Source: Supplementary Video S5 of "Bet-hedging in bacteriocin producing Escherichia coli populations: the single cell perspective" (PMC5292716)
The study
The authors grow E. coli MG1655 carrying the operon for colicin A, E2 or E7 (toxins that kill related bacteria) as single-layer colonies on agar pads, and use time-lapse microscopy to follow colicin expression, cell length and division in individual cells and their descendants.

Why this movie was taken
It is the colicin E2 strain under induction. Cells carry pBR322-ColE2 (colicin operon) and the reporter pUA66-ColE2, in which the colicin E2 promoter drives GFPmut2. The M9-glucose pad contains mitomycin C (50 ng/mL, described as sublethal), a DNA-damaging agent used as a classical colicin trigger. Green represents colicin promoter activity, not the toxin itself; the first frame is a grey phase-contrast view. Single panel, 100x phase objective, 37 °C. Images were recorded every 10 min; no clock or scale bar is visible in the two frames seen. The same strain without mitomycin C is in another movie.

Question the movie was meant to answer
With the inducing agent present, how do colicin E2 reporter signal, cell shape and cell division behave over time and from cell to cell?

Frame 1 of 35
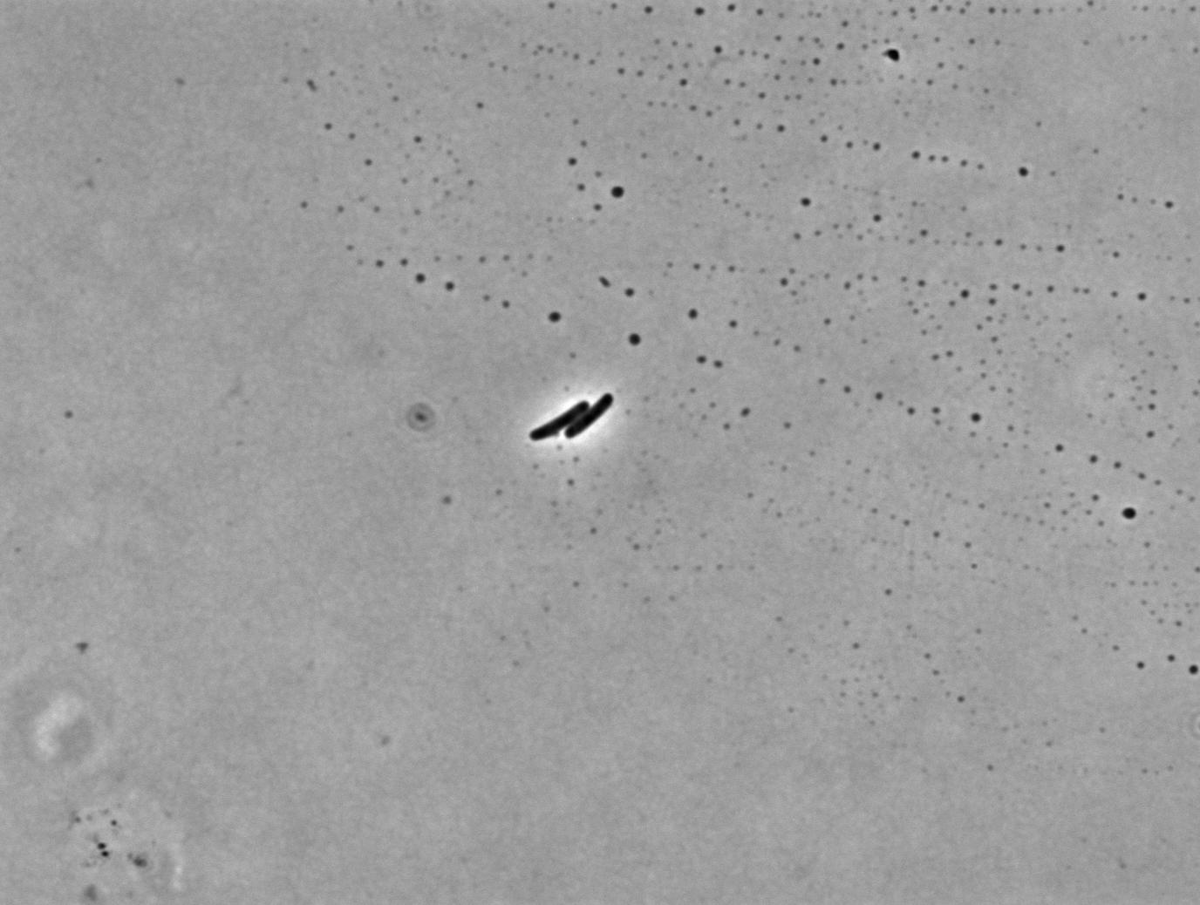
Two E. coli cells, lying side by side, are the founders of this colony, and each carries a DNA-damage alarm wired to a weapon. From other work, the LexA repressor normally keeps the colicin E2 operon nearly silent. The operon encodes a DNase toxin, an immunity protein that protects its maker, and a lysis protein that lets the toxin out, usually at the cost of the producer's life. Mitomycin C crosslinks DNA. RecA then assembles on the exposed single strands and triggers LexA to cleave itself, which frees the colicin promoter along with the other SOS genes. One of these, sulA, blocks FtsZ ring assembly, so damaged cells can keep growing without dividing. The experiment asks how promoter firing and division arrest unfold together in individual cells and their descendants, with GFP reporting transcription rather than toxin or release.

At this point both cells are short, phase-dark rods, so they are intact and dense, with no filamentation or lysis yet. Their close, overlapping alignment suggests they are sisters from a recent division, though that division was not filmed. Because this view is phase contrast only, it cannot show whether the promoter is already active. The scattered small dots are probably pad material, not bacteria.

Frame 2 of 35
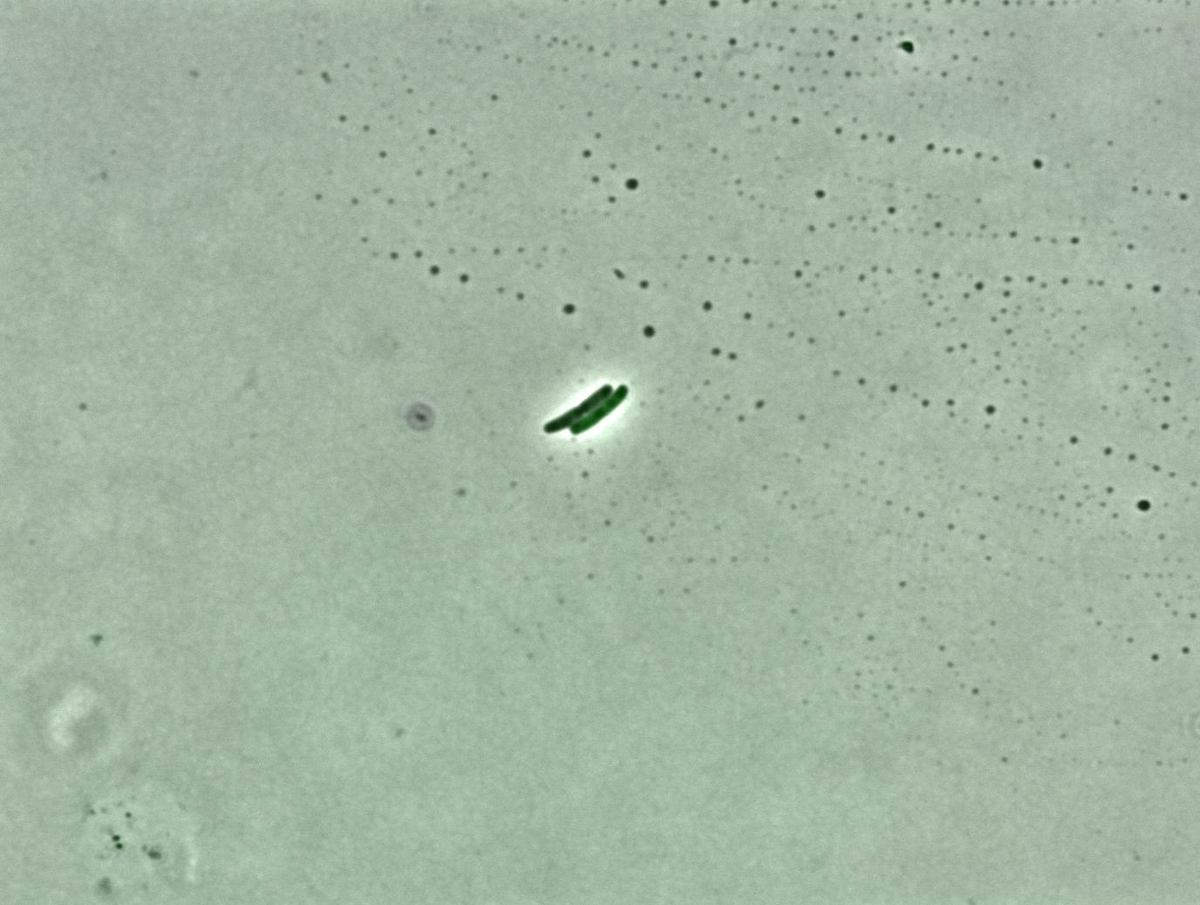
Both founders are growing without dividing: each rod has lengthened by roughly 15–20% while keeping its width, so wall synthesis and metabolism continue despite mitomycin C. If the step is the usual 10 min, that means a mass doubling in about 40–50 min, plausible for healthy growth on M9-glucose. This is not yet evidence of SulA arrest, because cells this short may simply not be due to divide.

The reporter can now be read, and the two cells already differ. The one on the lower side carries clearly more GFP than its neighbour, roughly threefold once the hazy background is allowed for, while the neighbour is only modestly above that haze. With no earlier fluorescence view, this could be early LexA release or GFP left from a previous promoter burst. If they are sisters, they would have inherited similar GFP concentrations, so the gap would more likely reflect separate promoter firing, perhaps from unequal DNA damage or reporter plasmid number. Both remain phase-dark, with no sign of lysis.

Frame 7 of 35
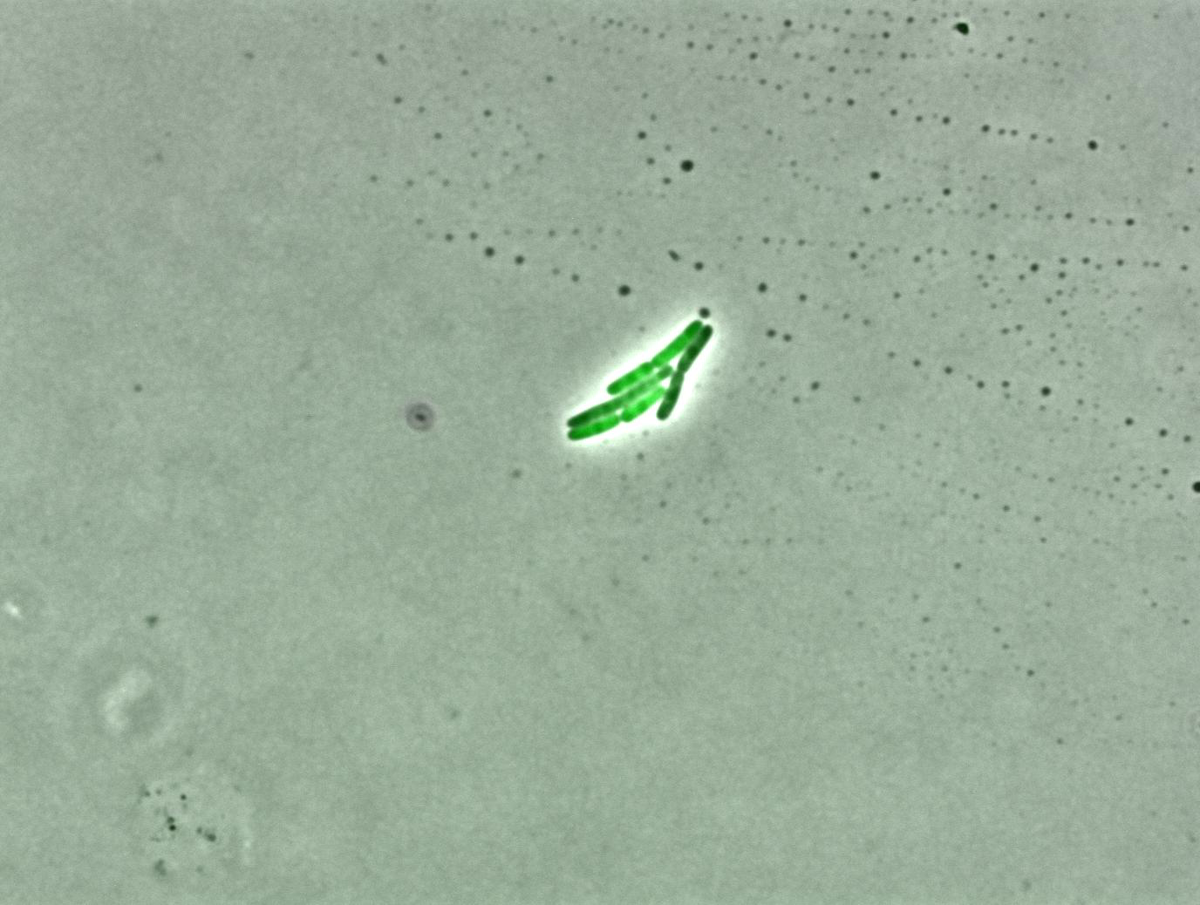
The colony is switching on the colicin E2 promoter without stopping division. The founders split in close succession into four cells, which elongated and then began a second round; constrictions now mark roughly eight daughters. If frames are 10 min apart, the rounds are about 30–40 min apart, so SulA, if induced, is not yet blocking FtsZ rings effectively. Damage at this dose is probably still modest or being repaired.

The lineages fire one after another. The initially dimmer founder leads: its two daughters gain GFP first and have roughly doubled or more by frame 5. One daughter of the brighter founder follows a step later, while her sister stays near the starting level. Since growth dilutes stable GFP, these rises need new transcription, probably from LexA release. The dim lineage elongates and is constricting too, so low reporter output does not mean a sick cell, and the early difference between founders did not predict who would fire first. Uneven DNA damage, promoter chance or reporter plasmid number could explain the staggered timing. No cell has lysed.

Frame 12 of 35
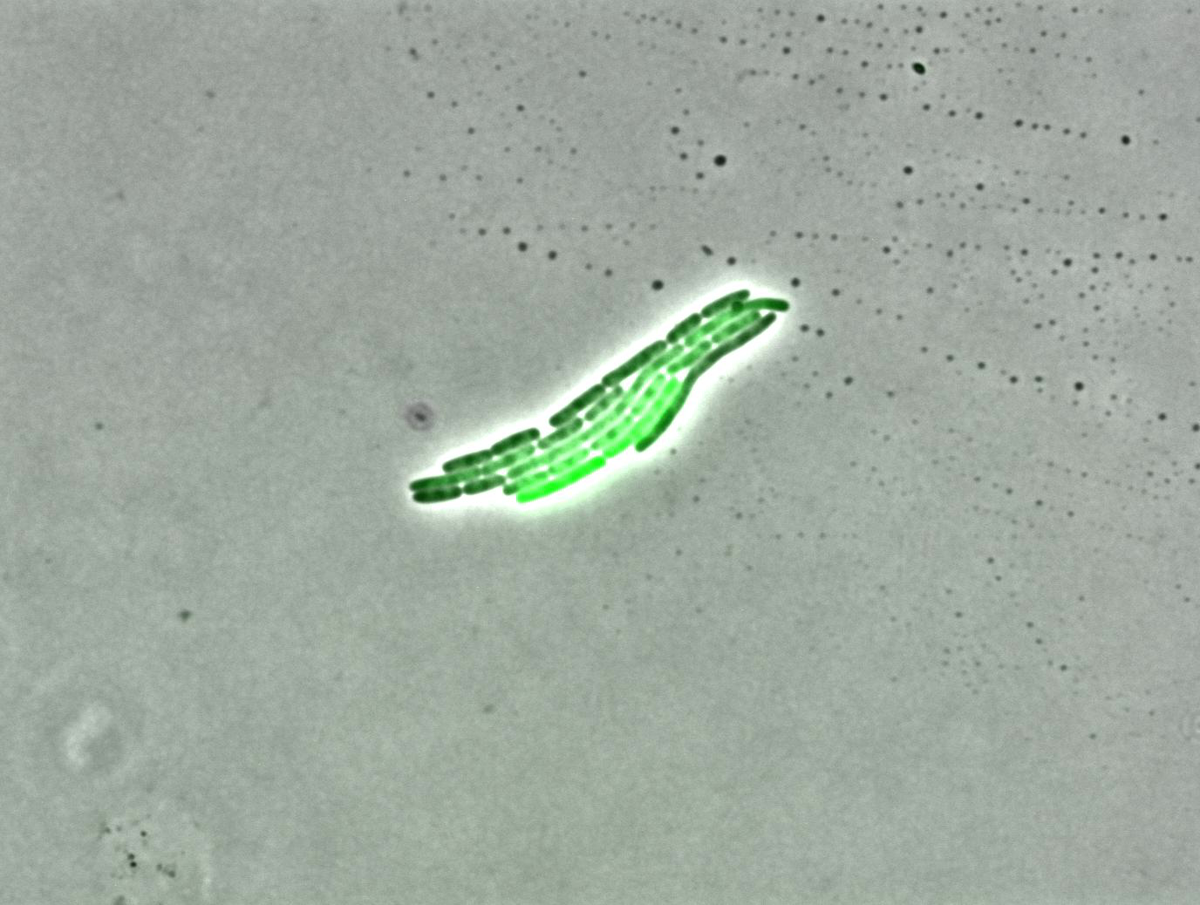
The colony keeps multiplying while strong colicin promoter activity narrows to a few cells, and the newest firing comes from the lineage that had been dim. Roughly eight cells become about 25–30, so most FtsZ rings still assemble and constrict. One of the two dim daughters slides onto the convex flank and lights up within two frames, its GFP rising almost threefold, while her sister beside her stays dim. Two cells that shared a mother and the same drug-containing pad therefore made opposite decisions, which points to damage or chance in the individual cell rather than to a fixed lineage state. The bright flank cells now lie end to end and are probably this cell's own progeny.

In the lineages that fired first, especially toward the colony's ends, GFP falls by about half. Growth dilution after a brief promoter burst fits best, though the background dims too, so display scaling may exaggerate the loss.

The brightest flank cell is nearly twice as long as many dim neighbours, a first hint that SulA may be delaying division where damage signalling is strongest. However, the dim sister strand has also grown long with few clear septa, so length and reporter output are not tightly coupled. No cell shows lysis, so promoter firing has not yet visibly cost any producer its life.

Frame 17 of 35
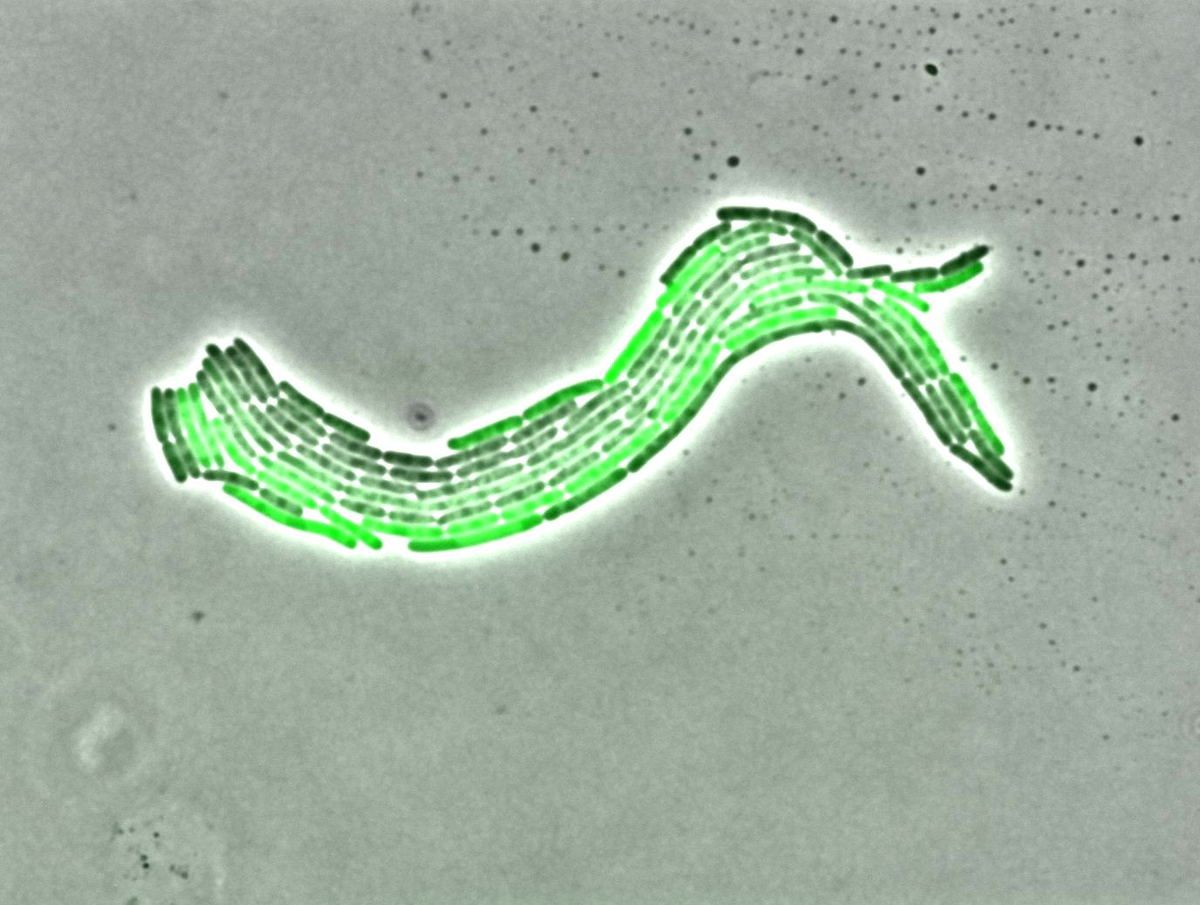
The colony is still multiplying quickly, and colicin promoter firing now appears in several separate places rather than in one kin group. Biomass has roughly tripled, so replication and FtsZ-driven division continue in most cells. New bright cells arise on the previously dim concave flank, in the far arm, and later among the dim cells at the opposite tip. Dark neighbours lie against many of them, which fits cell-by-cell LexA release better than a uniform response to mitomycin C. The packed interior is harder to judge, because glow from neighbours and phase shading blur its signal.

The bright convex-flank stretch now contains several bright cells, so strong firing there probably delayed division rather than blocking it. Some bright cells remain long, consistent with partial SulA inhibition, although saturated GFP could hide septa.

Growing rods push end to end until the ranks buckle: tip cells turn crosswise and stack, and the far arm splits. No ghost cells or gaps indicate lysis.

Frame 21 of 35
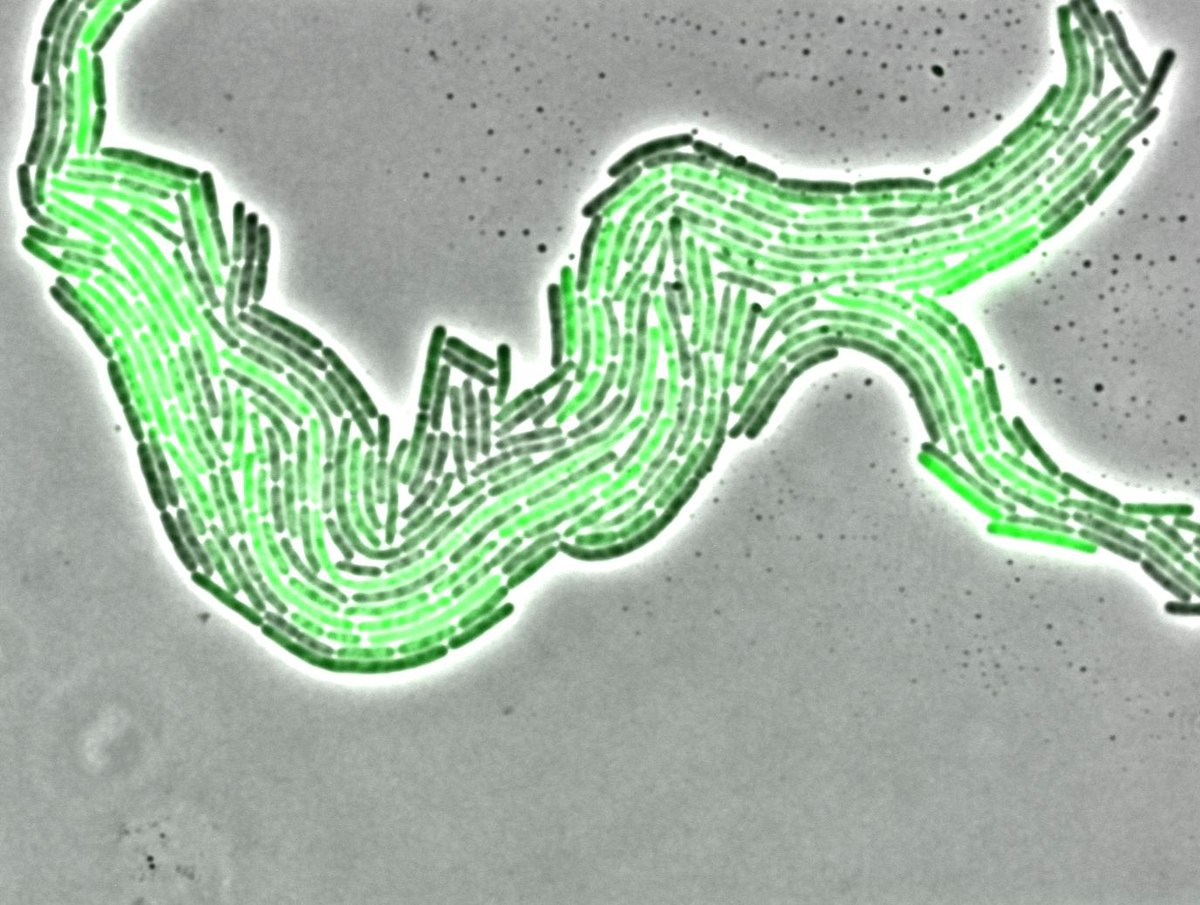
The colony has more than doubled in biomass, and cell division keeps pace. Most rods remain short even inside the brightest area, so SulA, if present, is not blocking division across this population. Near one end, the few bright crosswise cells have given way to a broad bright patch. Dilution alone would have dimmed them, so this suggests continued colicin E2 transcription in growing kin, although light from packed neighbours exaggerates interior signal.

Firing remains patchy. On the lower far arm, one edge cell grows to about twice the length of its neighbours while its GFP climbs, then divides into the two very bright edge cells seen now. These sisters again grow long, each well over one ordinary cell length, with no new constriction. That is the clearest match so far to LexA release with division that is delayed but not blocked. Outer convex-flank cells now look dimmer, which could mean promoter shutoff and dilution, or dimmer cells sliding outside bright ones, weakening the earlier idea of a sustained signal there.

Crowded growth buckles the concave side into folds. The gap that opens there is soon filled by crosswise cells, so it is mechanical, and no lysed ghosts are visible.

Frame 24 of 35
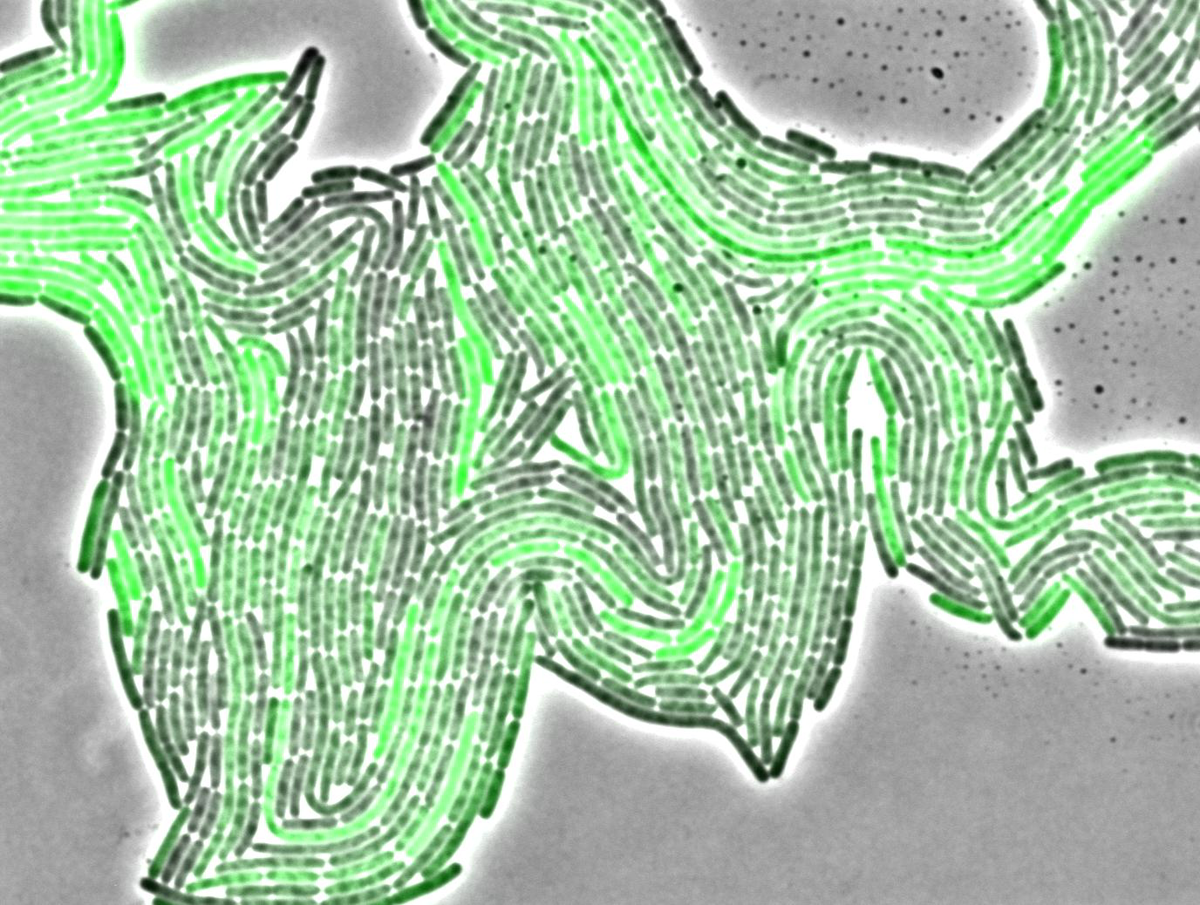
Growth is now diluting GFP across much of the colony, while a minority of cells keeps the colicin E2 promoter active and grows long. Biomass nearly doubles, and most interior rods, now dimmer, stay short and septate. That is the expected fate of stable GFP once LexA represses again, although the background haze fades too, so part of the drop may be display scaling.

Beside the former concave fold, a file of bright, slender cells runs through dim neighbours; one lengthens at the colony's own pace to about three ordinary cell lengths with no gap along its body. Nearby, a bright cell elongates and bends into a V, roughly doubling over two frames, and its phase outline runs smoothly through the bend, without the clear gap that separates ordinary neighbours. This is the strongest sign yet that SulA may block division where SOS is most active.

The block can be temporary. On the far arm the two long bright sisters each divide again, the outer first and the inner a frame later, and the outer pair's GFP then falls by nearly half, as expected if the damage signal ended and growth diluted the reporter. Signal persists in the broad bright end region.

Expanding ranks close the fold and trap small gaps beside bent cells. No ghosts are visible, so these look mechanical rather than lytic.

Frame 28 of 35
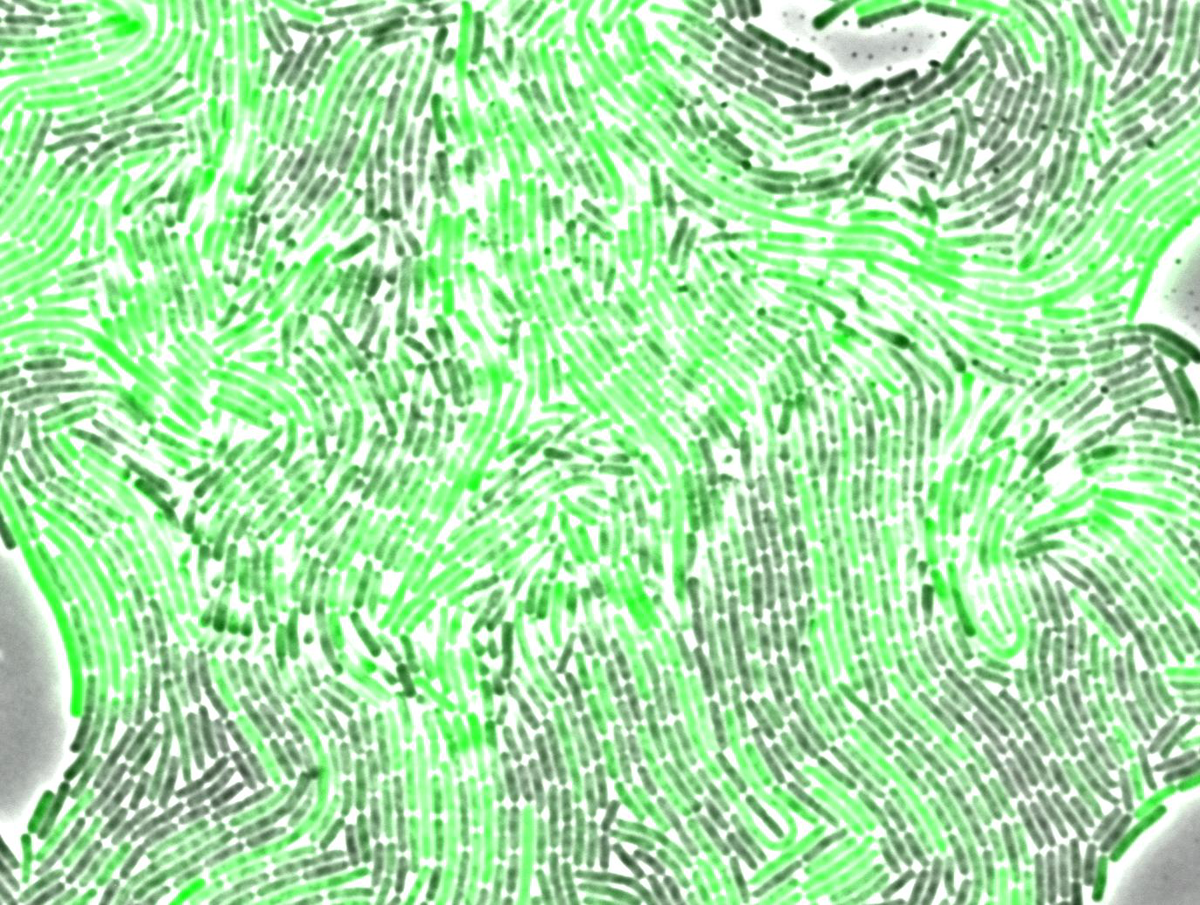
The colony has outgrown its single layer: between frames 25 and 26, crowded interior cells abruptly lose their parallel order. Short, tilted and overlapping rods first form a broken belt through the former folds, then spread through most of the centre. Continued elongation probably builds up compression until cells are forced out of the plane, as described near the centre of other E. coli colonies under agarose [PMC4208374]. The outer ranks, with less biomass beyond them to push against, stay flat.

Stacked cells add their GFP, so the central brightening cannot be read directly as a new wave of LexA release. Better evidence comes from flat regions: several files in the ordered band along the right-hand arm stay bright while growing, suggesting continued colicin E2 transcription. Ordered patches below the centre remain mostly dim, short and septate, so heterogeneity persists.

The clearest division block lies at the left edge, still in one layer. A single edge cell brightens until its signal saturates and grows from about two and a half to more than four ordinary cell lengths in frames 25–27, and longer since, with no septum anywhere in its phase outline. It elongates as fast as the colony grows, so only division has stopped, as expected if SulA is blocking FtsZ. The V-shaped cell is lost in the crowding. No ghosts are evident, though stacking could hide lysis.

